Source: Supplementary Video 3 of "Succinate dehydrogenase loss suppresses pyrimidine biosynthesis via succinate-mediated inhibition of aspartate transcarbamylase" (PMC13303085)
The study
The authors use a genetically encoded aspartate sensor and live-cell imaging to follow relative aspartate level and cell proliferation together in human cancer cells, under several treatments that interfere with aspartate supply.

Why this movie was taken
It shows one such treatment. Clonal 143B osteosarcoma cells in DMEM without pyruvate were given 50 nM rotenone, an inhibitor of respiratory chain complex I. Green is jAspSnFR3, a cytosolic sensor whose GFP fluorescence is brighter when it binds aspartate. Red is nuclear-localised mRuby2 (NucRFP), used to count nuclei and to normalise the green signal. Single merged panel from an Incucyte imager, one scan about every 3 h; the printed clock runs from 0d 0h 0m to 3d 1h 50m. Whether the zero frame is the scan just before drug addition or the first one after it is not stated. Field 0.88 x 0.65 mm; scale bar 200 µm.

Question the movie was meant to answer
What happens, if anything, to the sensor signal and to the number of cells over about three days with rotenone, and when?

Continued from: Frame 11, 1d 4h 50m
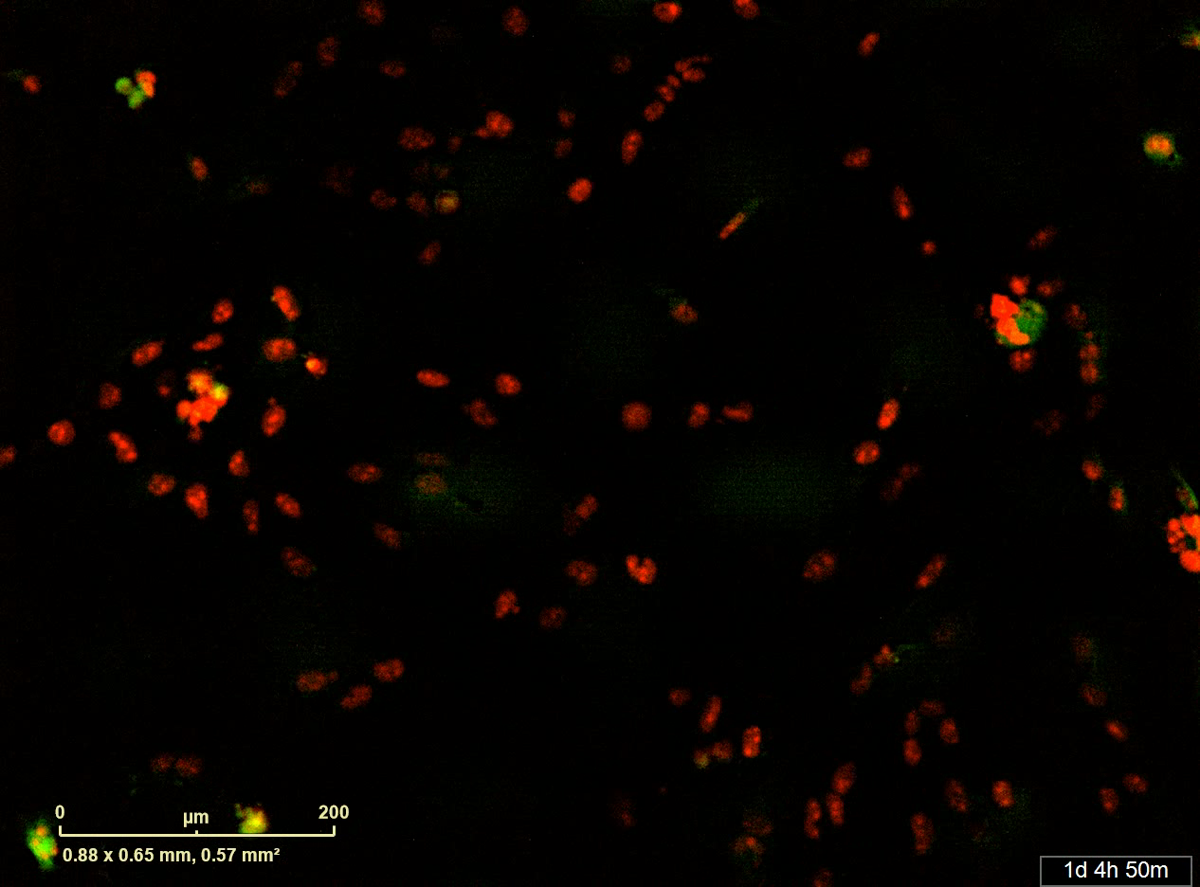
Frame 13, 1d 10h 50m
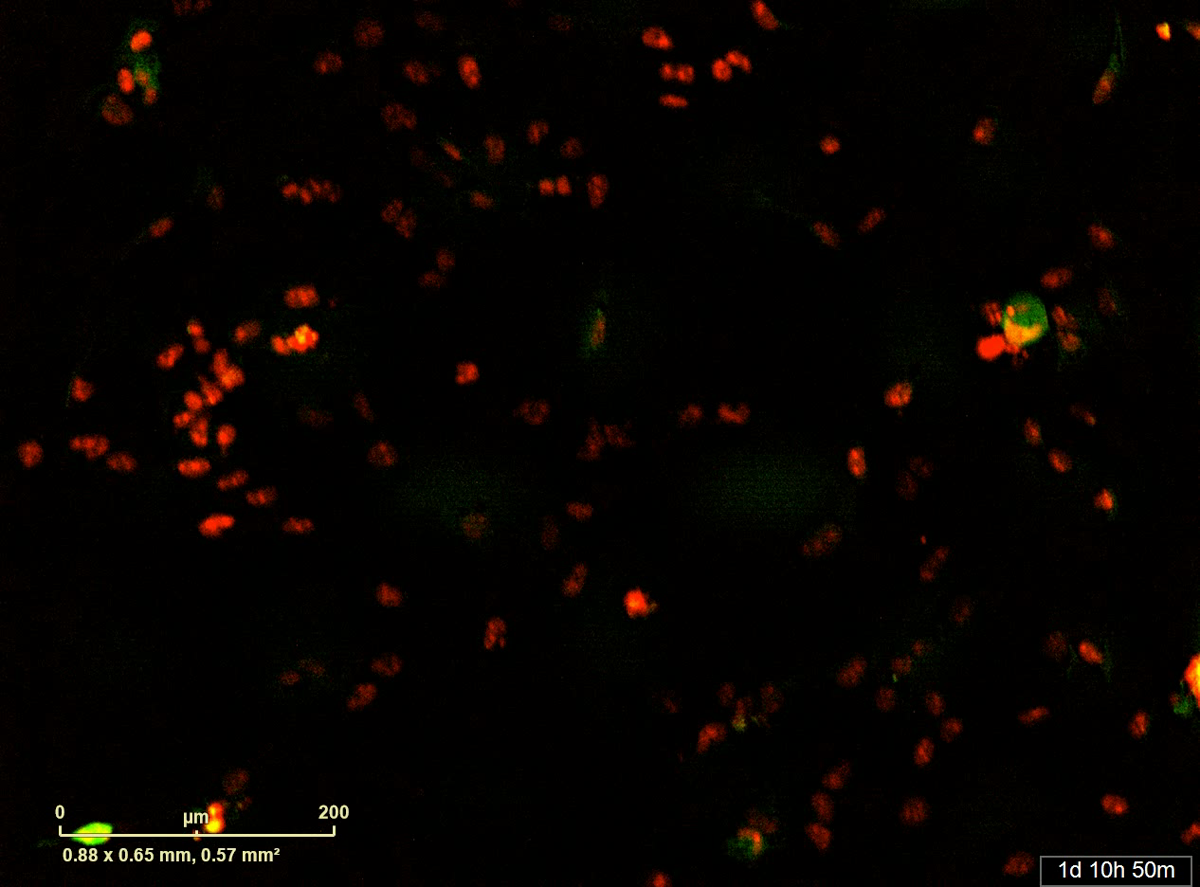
Cytosolic aspartate stays low in most cells, yet the division cycle still turns over. At lower left, one flat cell rounded until its sensor and mRuby2 signals overlapped, then gave way to two faint, adjacent nuclei with little jAspSnFR3, most likely its daughters. Residual aspartate supply is probably enough for occasional divisions.

Cell loss continues alongside this. The irregular bright cell at lower left broke into scattered pieces, supporting apoptosis, and a notched nucleus in the lower centre condensed and blebbed, probably another death. The upper-left lobed cell I thought might be dying has instead given way to a flat, multinuclear patch that retains sensor. The left clump has opened into a chain of nuclei or lobes, favouring respreading over death.

The right-hand sphere remains undivided with its mRuby2 still confined to nuclear lobes, making stress rounding likelier than mitosis. Among the upper-left cells, a tight row of small nuclear lobes has appeared where a single faint nucleus lay nearby, possibly an abnormal division or a multinucleate cell moving in. Nuclei number little more than six hours ago, about 1.6 times the start.

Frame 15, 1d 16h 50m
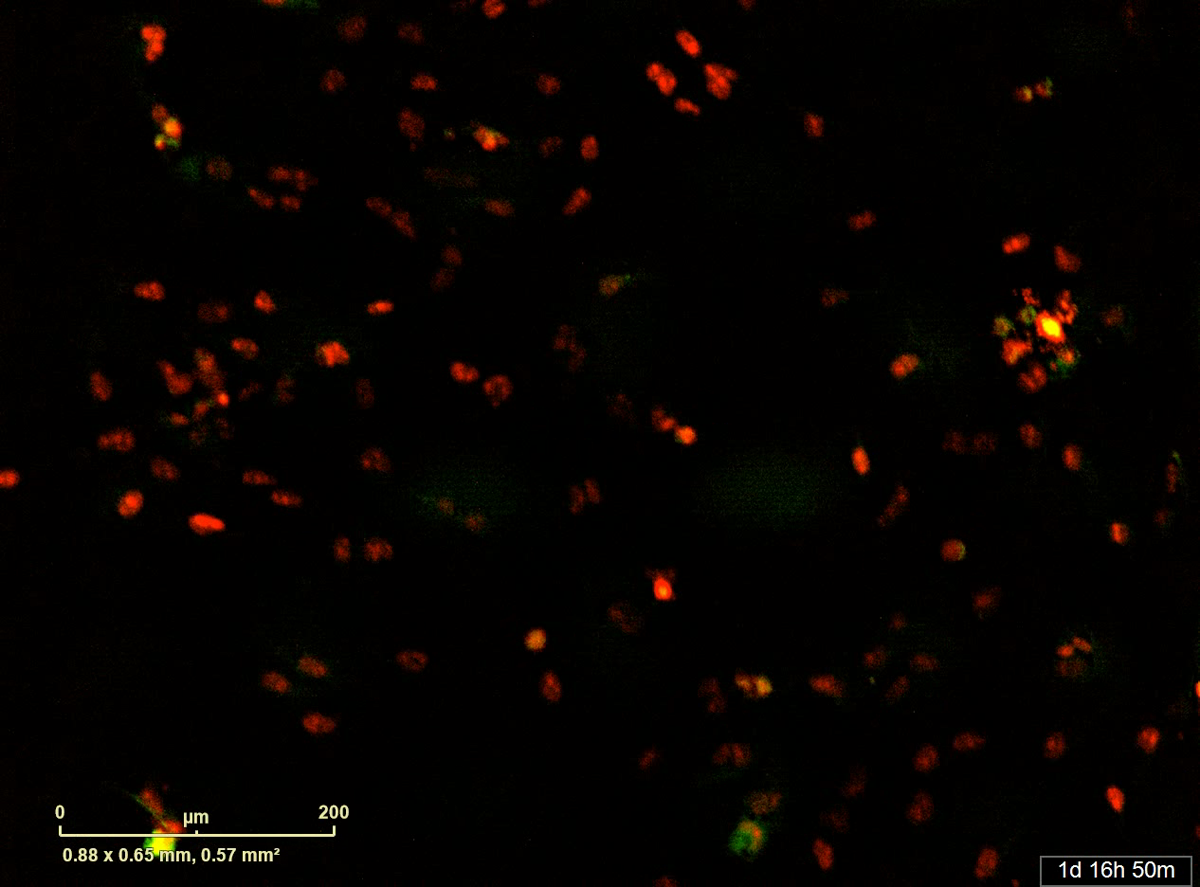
Cytosolic aspartate remains depleted with no general rebound, while occasional divisions and deaths keep net growth small: most spread cells still have little jAspSnFR3 around clear nuclei. Near the left patch of background glow, one dim flat cell rounded until its sensor and mRuby2 overlapped, then gave way to two faint adjacent nuclei, most likely daughters. Two more compact round cells, in the lower centre and lower right, may be entering mitosis, though stress rounding is equally possible.

The right-hand multinucleate sphere developed a ragged edge, then collapsed into a very bright core among small pieces. This favours blebbing death over delayed mitosis, and the core's brightness probably reflects compaction rather than recovered aspartate. In the upper-left patch, one cell rounded with mixed signals, then became compact bright lobes, through abnormal division or death, so its respreading did not secure survival. The left chain's nuclei have mostly dispersed, which adds apparent spread more than cell number.

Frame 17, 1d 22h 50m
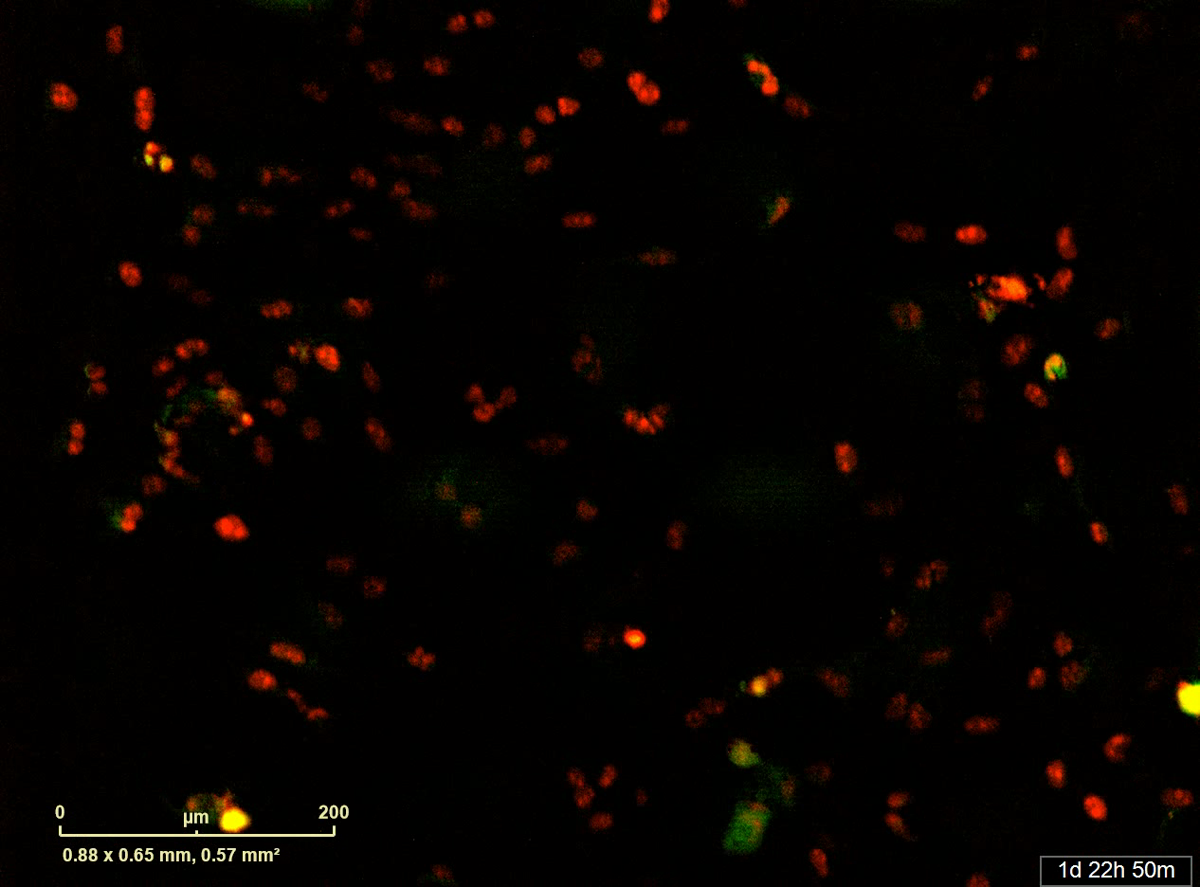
Cytosolic aspartate is still low in most cells, and slow division is adding cells: most spread nuclei have little jAspSnFR3 around them, while nuclei rose by roughly 15-20% over these six hours. In the lower centre, the compact round cell and a neighbour are no longer in place; a signal-bearing pair appears roughly 90 µm further down, then three or four dim nuclei near it. Division is possible, but at that distance the pair may simply have migrated there. The round cell at lower right became a faint two-lobed nucleus without strong sensor signal, through division or simple respreading.

A few cells keep visible sensor while flat: in the lower centre, a dim cell beside a brighter one rounded and then spread again with sensor still visible, and a new arc of signal lies among the left cluster's nuclei. Thickness explains these less easily, so partial recovery is possible there, but higher sensor expression or overlapping debris would look similar.

The right-hand collapsed core lost its sensor signal while keeping mRuby2, consistent with a dead cell leaking cytosol. The upper-left lobes shrank to small bright bodies, favouring death over the abnormal division I considered.

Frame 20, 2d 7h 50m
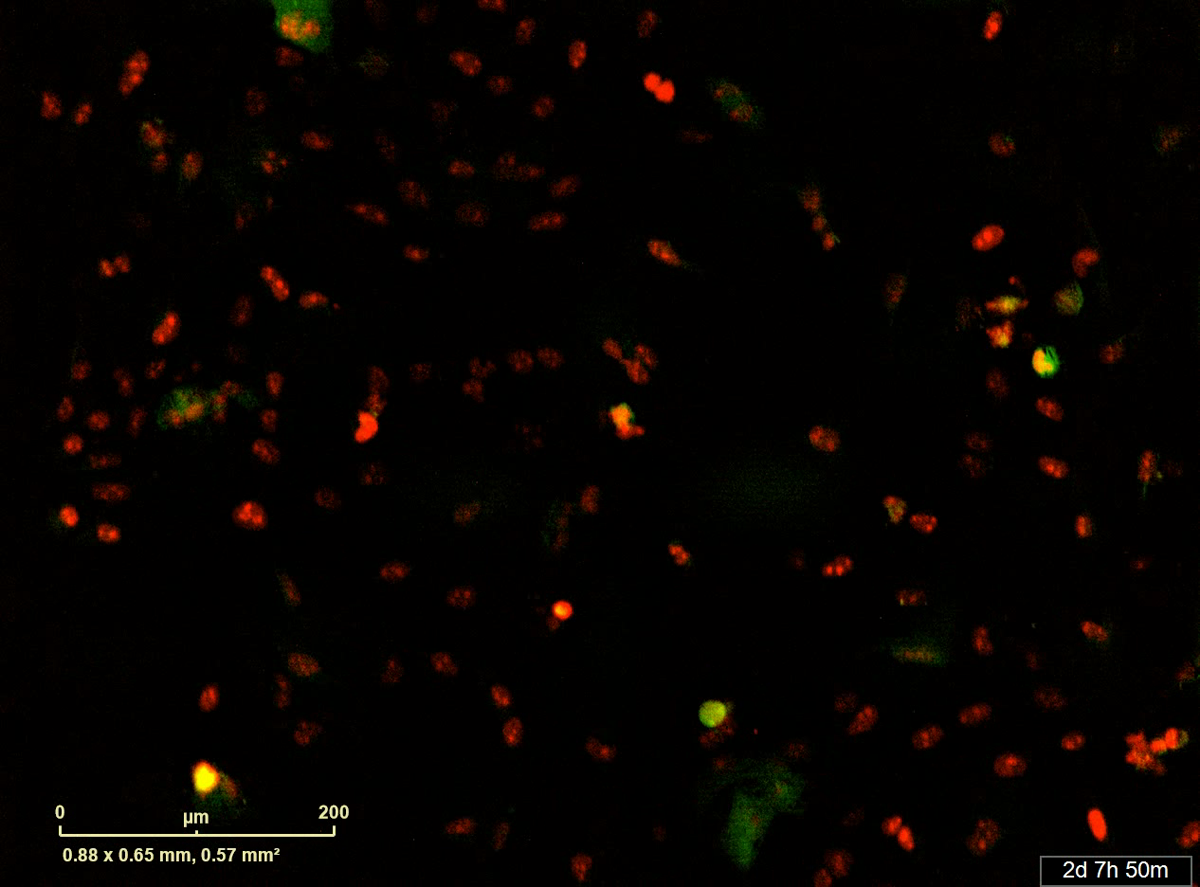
Cytosolic aspartate still stays low in most cells, and slow cycling continues on the third day. In the lower centre, a dim cell rounded until its jAspSnFR3 and mRuby2 signals overlapped, then gave way to a faint, elongated patch with what look like two nuclei, probably daughters. A lobed nuclear group to its left has resolved into two separate nuclei, suggesting another division. Nuclei are slightly more numerous at most.

A minority of flat cells keep clear sensor signal: one has moved in from the top edge, one brightened while spread at lower right, and the left cluster's arc has become a broader patch, making debris less likely. This fits partial aspartate recovery in a few cells, though higher sensor expression could explain the cells that were already bright.

Losses probably continue: a nucleus beside the left cluster condensed into a notched mass. The bright cell at the far right lost most of its sensor signal as its mRuby2 split into lobes, through death or abnormal mitotic exit.

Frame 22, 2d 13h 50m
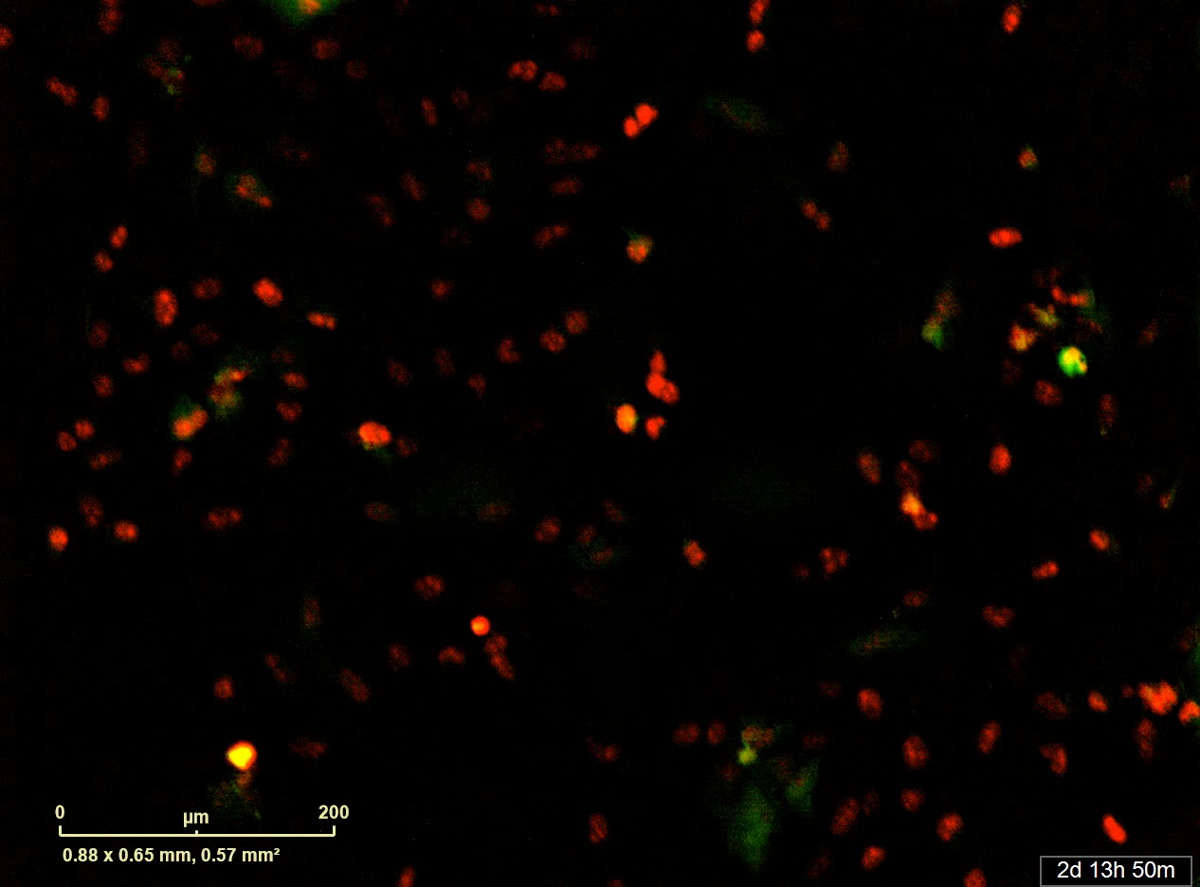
Cytosolic aspartate remains low in most cells, and cell number changes little as slow cycling is offset by losses. In the lower centre, the rounded cell with overlapping jAspSnFR3 and mRuby2 broke into several small bodies, leaving one bright remnant. This favours death over division, possibly during a failed mitosis. Left of the right cluster, a dim spread cell rounded and brightened, then elongated again with sensor signal mostly at one end. Division is possible, but daughter nuclei aren't clear enough to separate it from respreading.

The case for partial recovery has not strengthened. The lower-right flat cell dimmed as it elongated, and the left cluster's sensor patch split into two smaller, more compact signal-bearing groups. Those cells may still hold more aspartate, but contraction could concentrate the sensor.

The notched nucleus beside the left cluster became a fuller, two-lobed body with some sensor beside it rather than fragmenting, so I called its death too soon. The bright right-cluster cell stays round with its mRuby2 in lobes, which fits stress or abnormal mitotic exit better than ongoing mitosis.

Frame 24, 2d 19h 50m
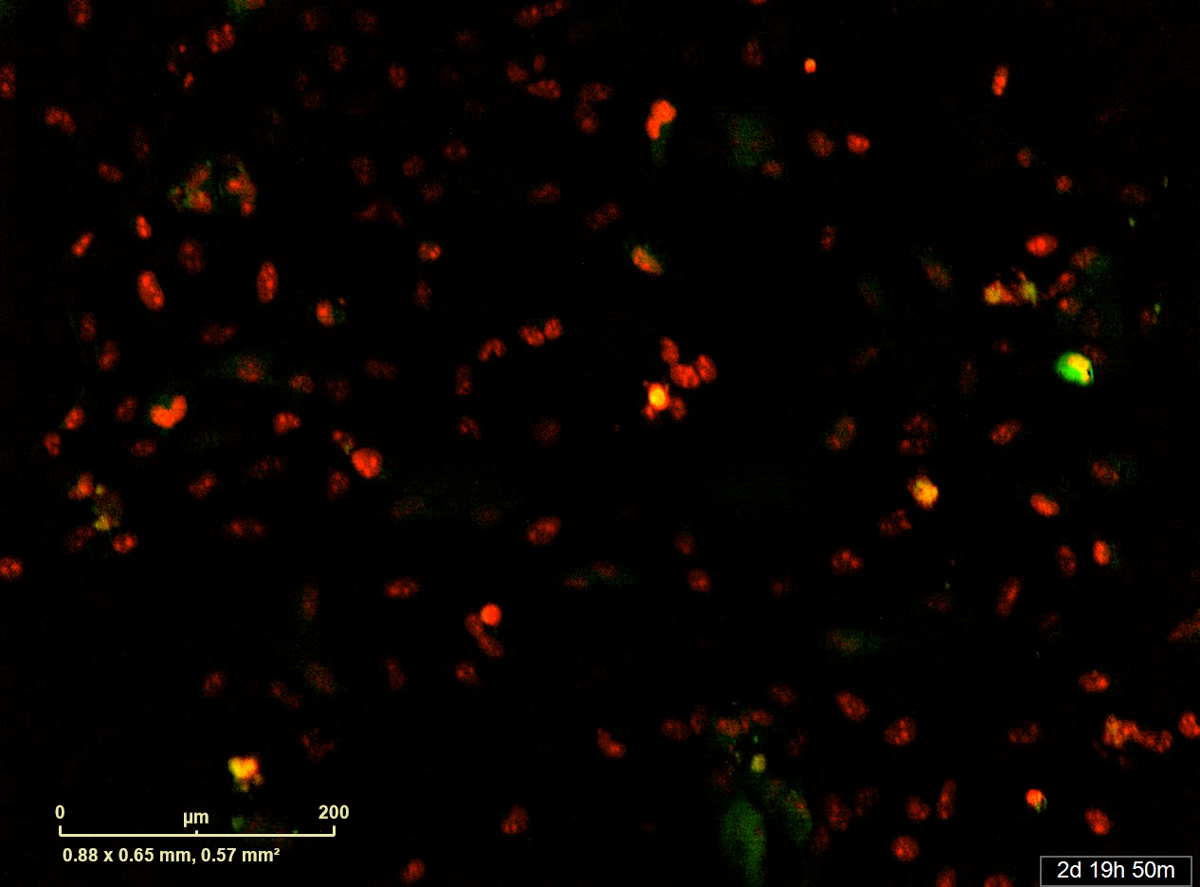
Cytosolic aspartate shows no general recovery approaching three days: most spread cells still carry little jAspSnFR3 around clear nuclei. Occasional division continues. The elongated cell left of the right cluster became two parallel bodies, then two separate, faint cells, so the division I left open now looks likely.

The left cluster weakens the case for recovery. As its compact signal-bearing cells flattened, sensor faded around one heart-shaped nucleus and left only a weak fringe around another, suggesting that contraction had concentrated it. The large flat cell in the lower centre still keeps clear signal, so a few cells may hold more aspartate or express more sensor.

Deaths probably offset some of the new cells. At upper left, a nucleus gave way to small mRuby2 fragments, while the bright lower-left body became irregular and lobed. Beside the central nuclei, a rounded cell developed a bright core with projections, suggesting blebbing. The right-cluster sphere remains undivided and sensor-bright, so it has kept its cytosol, unlike the earlier collapsed cell.

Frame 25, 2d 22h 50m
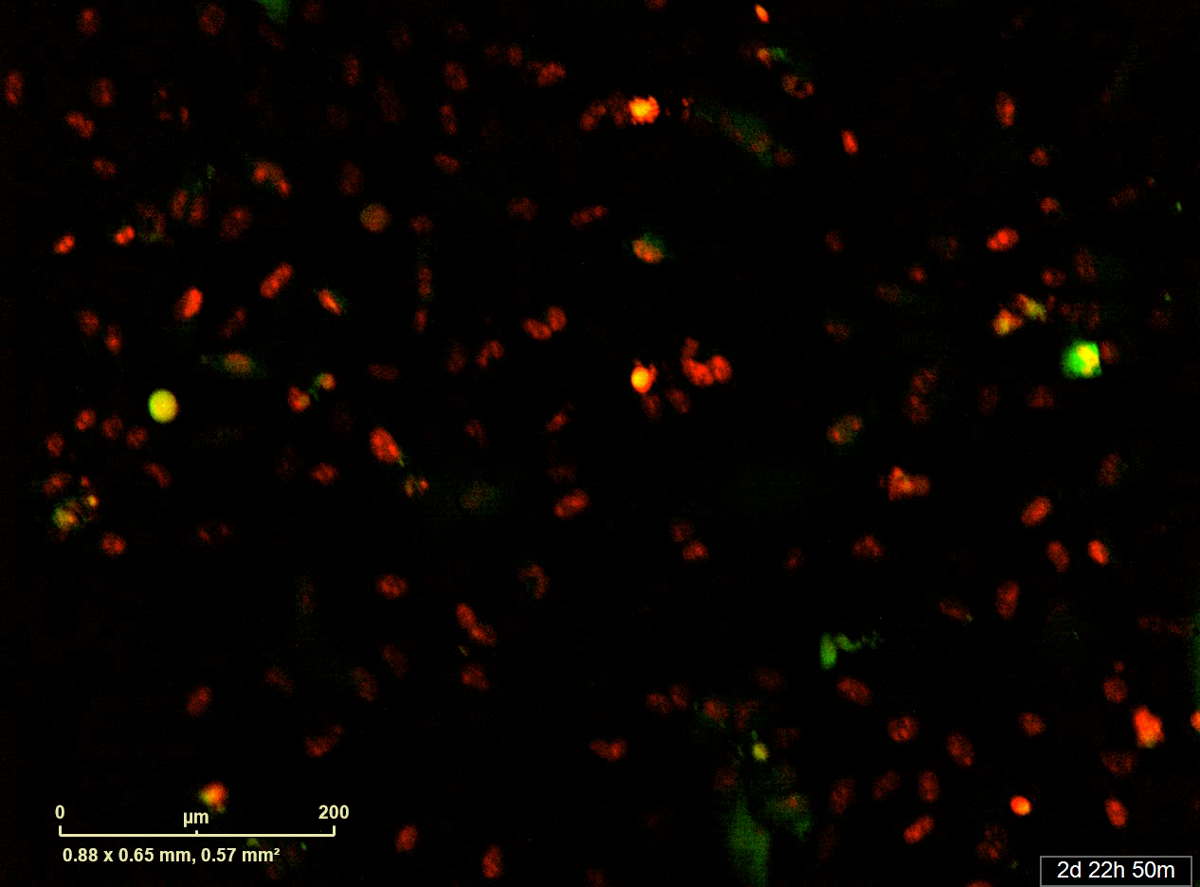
Cytosolic aspartate stays low in most cells, with no general recovery, while slow cycling and losses continue. At left, the cell with the heart-shaped nucleus has probably entered mitosis: a smooth sphere in its place has overlapping jAspSnFR3 and mRuby2, as expected after nuclear envelope breakdown. Sensor had just faded around this cell as it flattened, so its return on rounding points to thickness rather than aspartate. A dimmer round body in the upper left, also with mixed signals, may be another mitotic entry.

In the upper centre, a lobed cell became a crenated bright mass beside small mRuby2 fragments, suggesting blebbing death. The bright round cell left of the right cluster gave way to irregular mRuby2 lobes with less sensor, through death or abnormal mitotic exit.

The right-cluster sphere now has an angular edge, with sensor around compact mRuby2, so it may be reattaching. The large flat lower-central cell still keeps clear sensor signal, leaving local differences in aspartate or expression unresolved.

